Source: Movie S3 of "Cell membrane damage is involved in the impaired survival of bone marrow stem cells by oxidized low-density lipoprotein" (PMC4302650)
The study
The authors culture rat bone marrow multipotent adult progenitor cells (MAPCs) with oxidized low-density lipoprotein (ox-LDL) and test cell growth, survival, reactive oxygen species and plasma membrane integrity, with or without the antioxidant N-acetylcysteine (NAC) or the membrane repair protein rhMG53.

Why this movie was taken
It is one of four live dye-entry recordings (PBS control, ox-LDL, ox-LDL + NAC, ox-LDL + rhMG53). Here the cells had ox-LDL (10 µg/ml) plus NAC (1 mM); the methods give 24 h for ox-LDL exposure in this assay. After rinsing in Tyrode's solution, FM1-43 (shown green) was added. This dye does not cross an intact membrane and fluoresces when bound to cell lipids. Single-panel confocal view, filmed immediately after mixing with dye: 100 frames, 4.1 s apart, about 7 min. No scale bar or clock is printed.

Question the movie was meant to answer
In cells given ox-LDL together with NAC, does the distribution or amount of FM1-43 fluorescence change over time, and in which cells?

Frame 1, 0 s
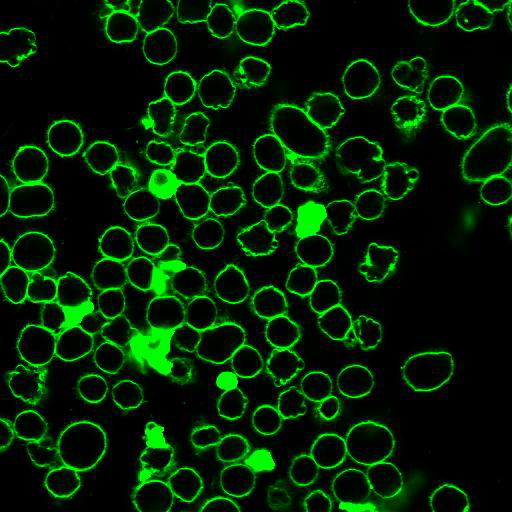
These rat MAPCs are each sealed by a lipid bilayer that keeps calcium and other solutes out, and cells normally patch small tears within seconds to minutes by bringing vesicles to the wound, a process in which MG53 is known to take part. Oxidized LDL can generate reactive oxygen species, and peroxidized lipids could weaken the bilayer or its repair; NAC, a thiol antioxidant and glutathione precursor, should limit that route, but not any damage the lipoprotein does to the bilayer directly. FM1-43 tests the barrier: it inserts into the outer leaflet and reaches the far larger pool of internal membranes through a breach, more slowly by endocytosis, or, in some cells such as sensory neurons, through open cation channels (PMC1779769).

At this first time point most cells are excluding the dye, which has already labelled their surfaces as thin, continuous rims around dark interiors. The cells are rounded and many touch, with shared borders flattened. A minority have scalloped or blebbed outlines, suggesting cortical stress or active blebbing, yet their interiors are still mostly dark, so an irregular surface does not by itself mean a leaky one. A few bodies, single or clumped, are filled to saturation; these are probably cells or fragments that lost integrity before filming, though lipid-rich debris could look alike. The test is whether rim-only cells now fill.

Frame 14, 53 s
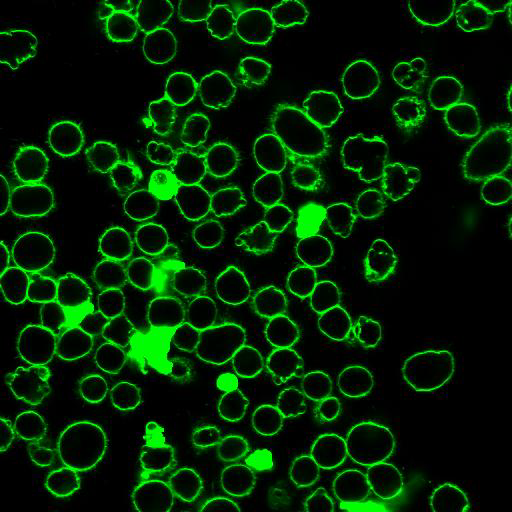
The barrier is holding in nearly all cells: over almost a minute in dye, the smooth, rounded MAPCs keep FM1-43 at their surfaces and their interiors stay dark. An open tear would probably have let dye reach internal membranes and brighten them by now.

The irregular cells are the active ones. The large lobed cell redraws its indentations, a neighbour loses a small bleb on one side and later shows one on the opposite side, and the isolated notched cell becomes rounder with a bright fold inside its outline. This strengthens the case for active blebbing. In other cells, pressure pushes membrane off the cortex and actomyosin then pulls it back within tens of seconds. Recent detachment, ox-LDL stress or early apoptosis could each drive it here.

In the bodies already heavily stained, the dark patch in the large clump fills within about 10 s and the ring-like cell's dim centre shrinks, as expected if their membranes were already breached. The first entry into a rim-stained MAPC is also starting: an irregular cell near the upper right edge gains haze along one side of its cytoplasm while the rest of its interior stays dark.

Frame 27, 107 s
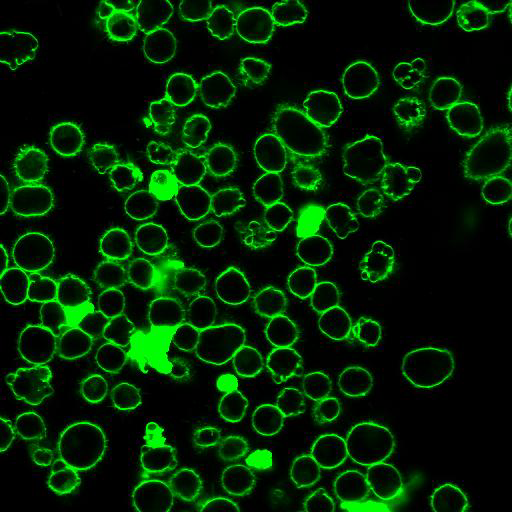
Dye entry is under way in a few MAPCs, while the rest still show FM1-43 as a surface rim around a dark interior after almost two minutes. The irregular cell near the upper right edge now has a bright band of stained cytoplasm beside a dark area, probably its nucleus, so its barrier is probably failing. One smooth cell in the top cluster has a thicker, brighter rim and haze that has risen steadily inside it, and a small cell near the saturated body in the upper half is starting to do the same. Several smooth cells shrink slightly and show hairy outlines, as if cut nearer their caps, which can also make an interior look hazy.

The cortex of the irregular cells keeps remodelling. The large lobed cell loses its deep indentations by about 94 s and stays nearly round, so its folded membrane is probably being pushed out by internal pressure. The scalloped cell in the middle starts budding small blebs on one side by about 70 s and is a cluster of small rings by 107 s, and the isolated notched cell puts out round blebs at its top and lower edge. Each bleb is outlined but dark inside. That fits sealed membrane lifted off the cortex, though blebs often lack organelles, so a dark lumen is weak proof of sealing.

The already saturated bodies change little.

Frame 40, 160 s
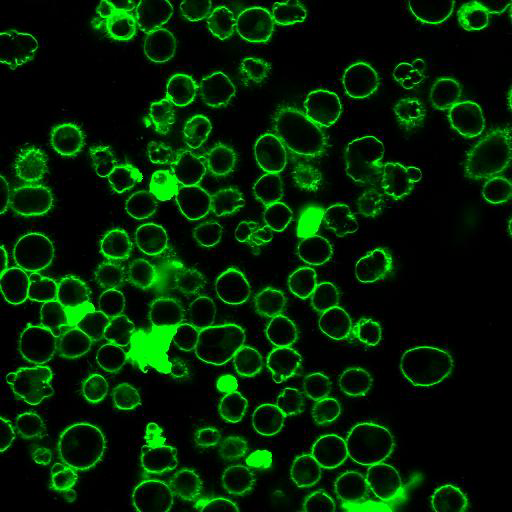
Dye entry is recruiting more MAPCs, although most still confine FM1-43 largely to the surface. In the top-cluster cell and in the irregular cell near the upper right edge, strongly stained cytoplasm now surrounds a sharply dark centre. That pattern fits dye reaching cytoplasmic membranes around a nucleus, so entry rather than a shift of section is the better reading for both. A few others follow with weaker stain: a scalloped neighbour in the top row, a small cell above the ring-like saturated body, and a small cell by the lower left. Fainter internal haze is also starting in smooth cells, including the isolated one near the upper left. Speckle in cells with hairy, shrinking outlines more likely reflects a section nearer their caps.

Blebbing continues largely without filling. Between about 123 and 144 s the isolated notched cell replaces its scallops with a smooth bulge, its folded membrane gathering on one side. The large lobed cell, nearly round before, folds inward again on one flank. Such reversals suggest local cortical detachment and actomyosin recovery, so those cells probably still have energy.

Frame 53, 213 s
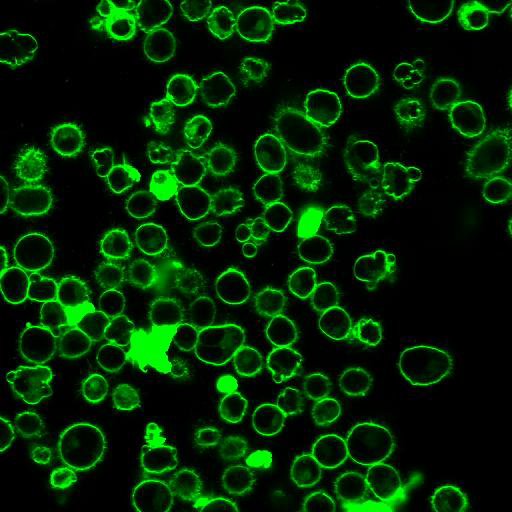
Filling continues and widens: about a quarter of the outlined MAPCs now show clear stain inside, though a section nearer the caps explains part of that. The top-cluster cell's cytoplasm remains bright around a sharply dark centre, probably its nucleus, and the cell near the upper right edge keeps its broad stained band. The small cell above the ring-like saturated body brightens most in this interval, its cytoplasm filling around a dark oval. Progressive filling supports a persistent breach, since a promptly resealed one should plateau, but continuing endocytosis would also accumulate dye. Many rim-stained cells, including the large elongated one beside the saturated clump, also gain a faint internal haze bordering a darker area; slow endocytosis or a small leak could explain this.

Blebbing is still vigorous. The isolated notched cell buds small rings from its folded side, and the large lobed cell draws its sharp outline inward, leaving a fuzzy fringe. In the central ring cluster, a round vesicle becomes sharply outlined below the others by about 205 s, having been only a dim patch before. It may have been released, or may have swelled into the focal plane while still tethered. Its dark lumen again shows blebbing without obvious dye filling.

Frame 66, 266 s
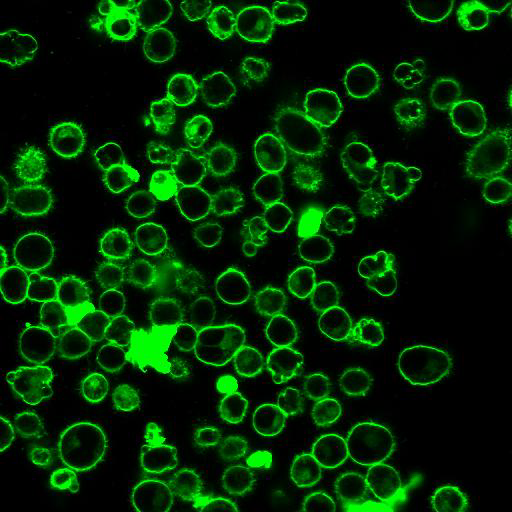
Dye entry is now a population-wide trend, slow and uneven: roughly four in ten outlined MAPCs show clear stain in part of their interior, while the rest still carry FM1-43 mainly at the surface. The signal collects as a one-sided patch or a perinuclear crescent that skirts a dark nucleus, seen in the large elongated cell, the isolated smooth cell near the upper left and many others. Slow endocytosis into a compartment beside the nucleus would give that pattern, and so would a small leak, because internal membranes are concentrated there. Some hazy cells have hairy, reduced outlines and are probably cut near their caps, which inflates the count.

Blebs are both growing and collapsing. From about 221 s the isolated notched cell inflates a small bleb into a broad, dark lobe, probably as pressure drives cytosol through a weakened cortex. The central ring cluster does the reverse, crumpling into folded membrane from about 250 s, as if its blebs were retracting or deflating. The round vesicle below persists in place and may be tethered. The large lobed cell elongates while a spot on its flank brightens, probably gathered membrane; a dim haze now surrounds a dark oval inside it, probably its nucleus.

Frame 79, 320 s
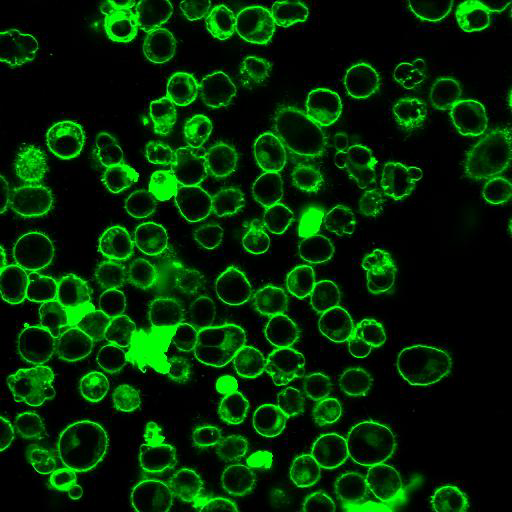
Dye keeps collecting inside the MAPCs already affected, and strongly stained cytoplasm becomes more common. The isolated smooth cell near the upper left, hazy for some time, now holds a bright internal crescent around a sharply dark area, probably its nucleus, with small bright granules around it. A cell beside the large oval one fills on its lower side in the same way, and the patch in the large elongated cell deepens. Granules suggest vesicles, hence endocytosis, but dye reaching organelles through a slow leak could look similar. The cell outlines sharpen and widen again as the section returns toward mid-cell, so these crescents are not cap artefacts.

Blebbing cells are redistributing membrane and probably cytosol between lobes. In the central ring cluster, a large round lobe swells beside the lower vesicle and replaces the small rings by about 291 s, its folded membrane gathering above. The vesicle blurs and is lost as the lobe grows, so whether it was tethered or free stays open. In the isolated notched cell, the older smooth bulge crumples into folds while the newer lobe below persists. The large lobed cell buds two dark-centred blebs from about 303 s, and the cell with a ringed flank at lower right has inflated one by about 312 s. Such turnover suggests local cortical failure and recovery, the lobes themselves staying dark.

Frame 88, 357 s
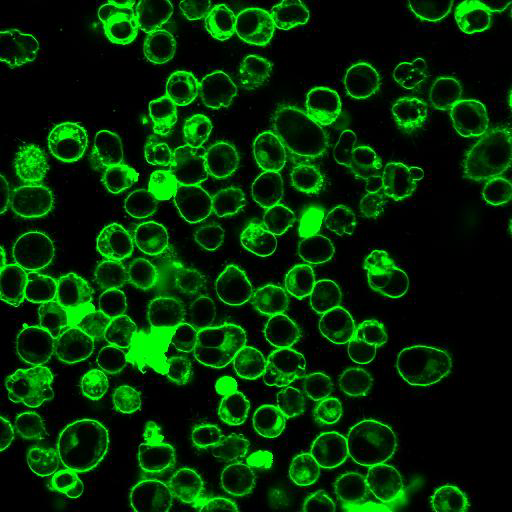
Two processes speed up together: stained MAPCs fill faster, and blebs expand into large lobes. The cell beside the large oval one nears saturation in its lower cytoplasm, its nucleus-like area still dark. The isolated smooth cell near the upper left now has a wide, granular stained region around its dark nucleus and a visibly broader outline, so it may be swelling as well as returning to mid-section. A small speckled cell below the saturated clump brightens through an enlarging cap. Loss of barrier would let in dye, water and calcium together, though endocytosis could supply part of the granular stain.

The new lobes stay dark inside. The isolated notched cell, partly crumpled before, starts a bulge low on one side by about 328 s and inflates it into a broad lobe by 353 s; an older membrane arc remains inside, perhaps an overlapping lobe. The fold-rich membrane on its opposite side probably supplies surface, as cytosol can flow in faster than new membrane is made. The large lobed cell's two small blebs become one elongated lobe by about 336 s, so they were probably connected outside the focal plane. The central ring cluster also broadens, keeping its folds to one side.

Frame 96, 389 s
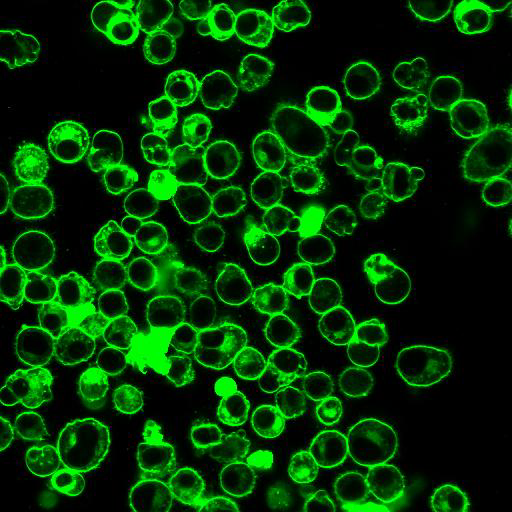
Dye filling and blebbing both spread to more MAPCs. About half of the outlined cells now hold clear stain inside, and the strongly stained ones keep gaining: the cell beside the large oval one saturates around its dark nucleus, and the small speckled MAPC below the saturated clump, brightening for minutes, extends its saturated cap while a hazy lobe appears beneath it from about 369 s. Others remain mostly rim-stained, so cells differ widely in how fast they take up dye.

Lobes appear on cells that had looked quiet. Between two rounded cells above the saturated clump, a small ring appears by 369 s and enlarges steadily to 389 s. The lower scalloped cell, the many-lobed cell near the left edge, one in the top cluster and the saturating cell beside the large oval one also extend thin-rimmed, darker lobes. Local cortical detachment with pressure-driven cytosol flow probably explains this; osmotic or calcium entry through a failing membrane, late ox-LDL injury, apoptosis or the strain of dye and rinsing could each weaken the cortex. The isolated notched cell and central ring cluster now each pair a rounder, smooth lobe with compacted folds, as if cytosol were moving into the lobe.

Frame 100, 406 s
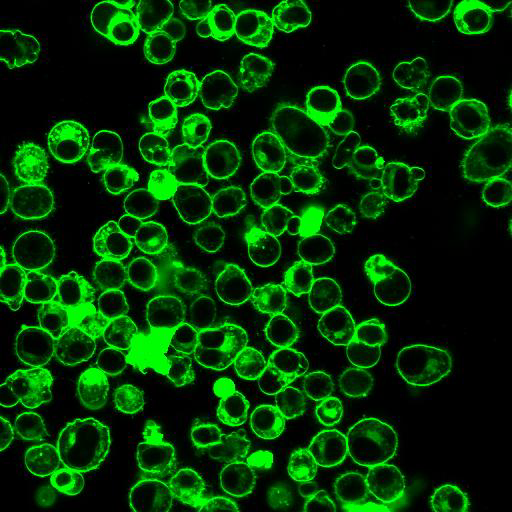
After nearly seven minutes in dye, internal FM1-43 is the commoner state: more than half of the outlined MAPCs hold clear stain in part of their interior, about a fifth are strongly stained overall, and the remainder keep mainly a surface rim. Nuclei stay dark in the filled cells, as expected for a dye that lights up cytoplasmic membranes. The small speckled cell below the saturated clump shows the most complete change: its stained cap approaches saturation as its body lengthens into the hazy lobe beneath, which comes into focus as part of the same cell. Swelling through a failing membrane would explain both, though membrane moving into the focal plane could contribute. Stain is still rising in others, including the elongated cell's patch and the top-cluster cell.

Dark lobes keep growing, including the ring between two rounded cells above the clump and a new bulge, clear by about 397 s, on a smooth cell near the centre.

Overall, NAC has not kept dye out of these cells. A slow, uneven loss of barrier with ongoing blebbing fits best, with endocytosis probably adding to it; how much NAC slows the process can be judged only against ox-LDL alone.

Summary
The plasma membrane keeps FM1-43 on its outer face, so dye gain inside a MAPC reports a breach, endocytic uptake or, less likely, entry through channels. At 0 s most cells showed thin rims and dark interiors, while a few bodies, probably already damaged, were saturated. New filling began early in an irregular cell near the upper right edge (hazy by 53 s) and a top-cluster cell (hazy by 107 s, clear by 160 s). It then spread: cells with clear stain in part of the interior made up about 7% of 99 outlined cells at 107 s, 25% at 213 s, 40% at 266 s and 57% at 406 s, some of the middle counts being inflated by sections near the caps. Brightly stained area outside the starting bodies stayed flat until about 190 s, then grew roughly fourfold. Stain took the form of perinuclear crescents, one-sided patches and granules around dark nuclei. Irregular cells blebbed throughout, and from about 330 s large smooth lobes appeared on more cells, probably where membrane detached from a weakened cortex and pressure drove cytosol in.

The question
Yes. FM1-43 moves from a surface rim to the cytoplasm, and its amount rises, in more than half of the cells by 406 s and strongly in about a fifth; the rest stay mainly rim-stained, and the bodies saturated at the start have little range left to report change. Compared with the companion movies by the same measure, this recording (57% of cells with clear internal stain) resembles ox-LDL alone (61%) and lies well above PBS (21%) and ox-LDL with rhMG53 (5%). NAC therefore gives no visible protection here, with one movie per condition and with focus differing between them. The same group later reported that NAC blocked ROS but not the dye entry, and inferred direct membrane damage independent of ROS (PMC6933383). The movies do not measure ROS, and endocytosis, shifts of section and moving folds can also brighten interiors.

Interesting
First, large dark lobes spread late, including onto cells that had looked smooth (357–406 s), just as filling accelerates. Water and calcium entering through leaky membranes could cause both, though some lobed cells fill little. A few such lobes also appear late with ox-LDL alone and no comparable wave is obvious in PBS, which argues against dye or illumination as the sole cause. I am confident of the spread, not the cause. Image actin, calcium and annexin V, with and without rhMG53.

Second, several cells, including the large elongated one beside the clump, gather dye in a one-sided patch, and the isolated smooth cell adds bright granules. This may be an endocytic recycling compartment as well as leakage; uptake raised by ox-LDL would also separate this movie from PBS. Confidence is moderate. Test with cooling, a dynamin inhibitor, Rab11 labelling and an impermeant nuclear dye.

Third, the isolated notched cell and central ring cluster separate compact bright folds from smooth lobes by 389–406 s. Folds may be a membrane reservoir feeding the lobe, with lobes dark because they lack organelles. The separation is clear; the transfer is a guess. Volumetric imaging with membrane, organelle and cytosol markers, plus myosin inhibition, would test it.

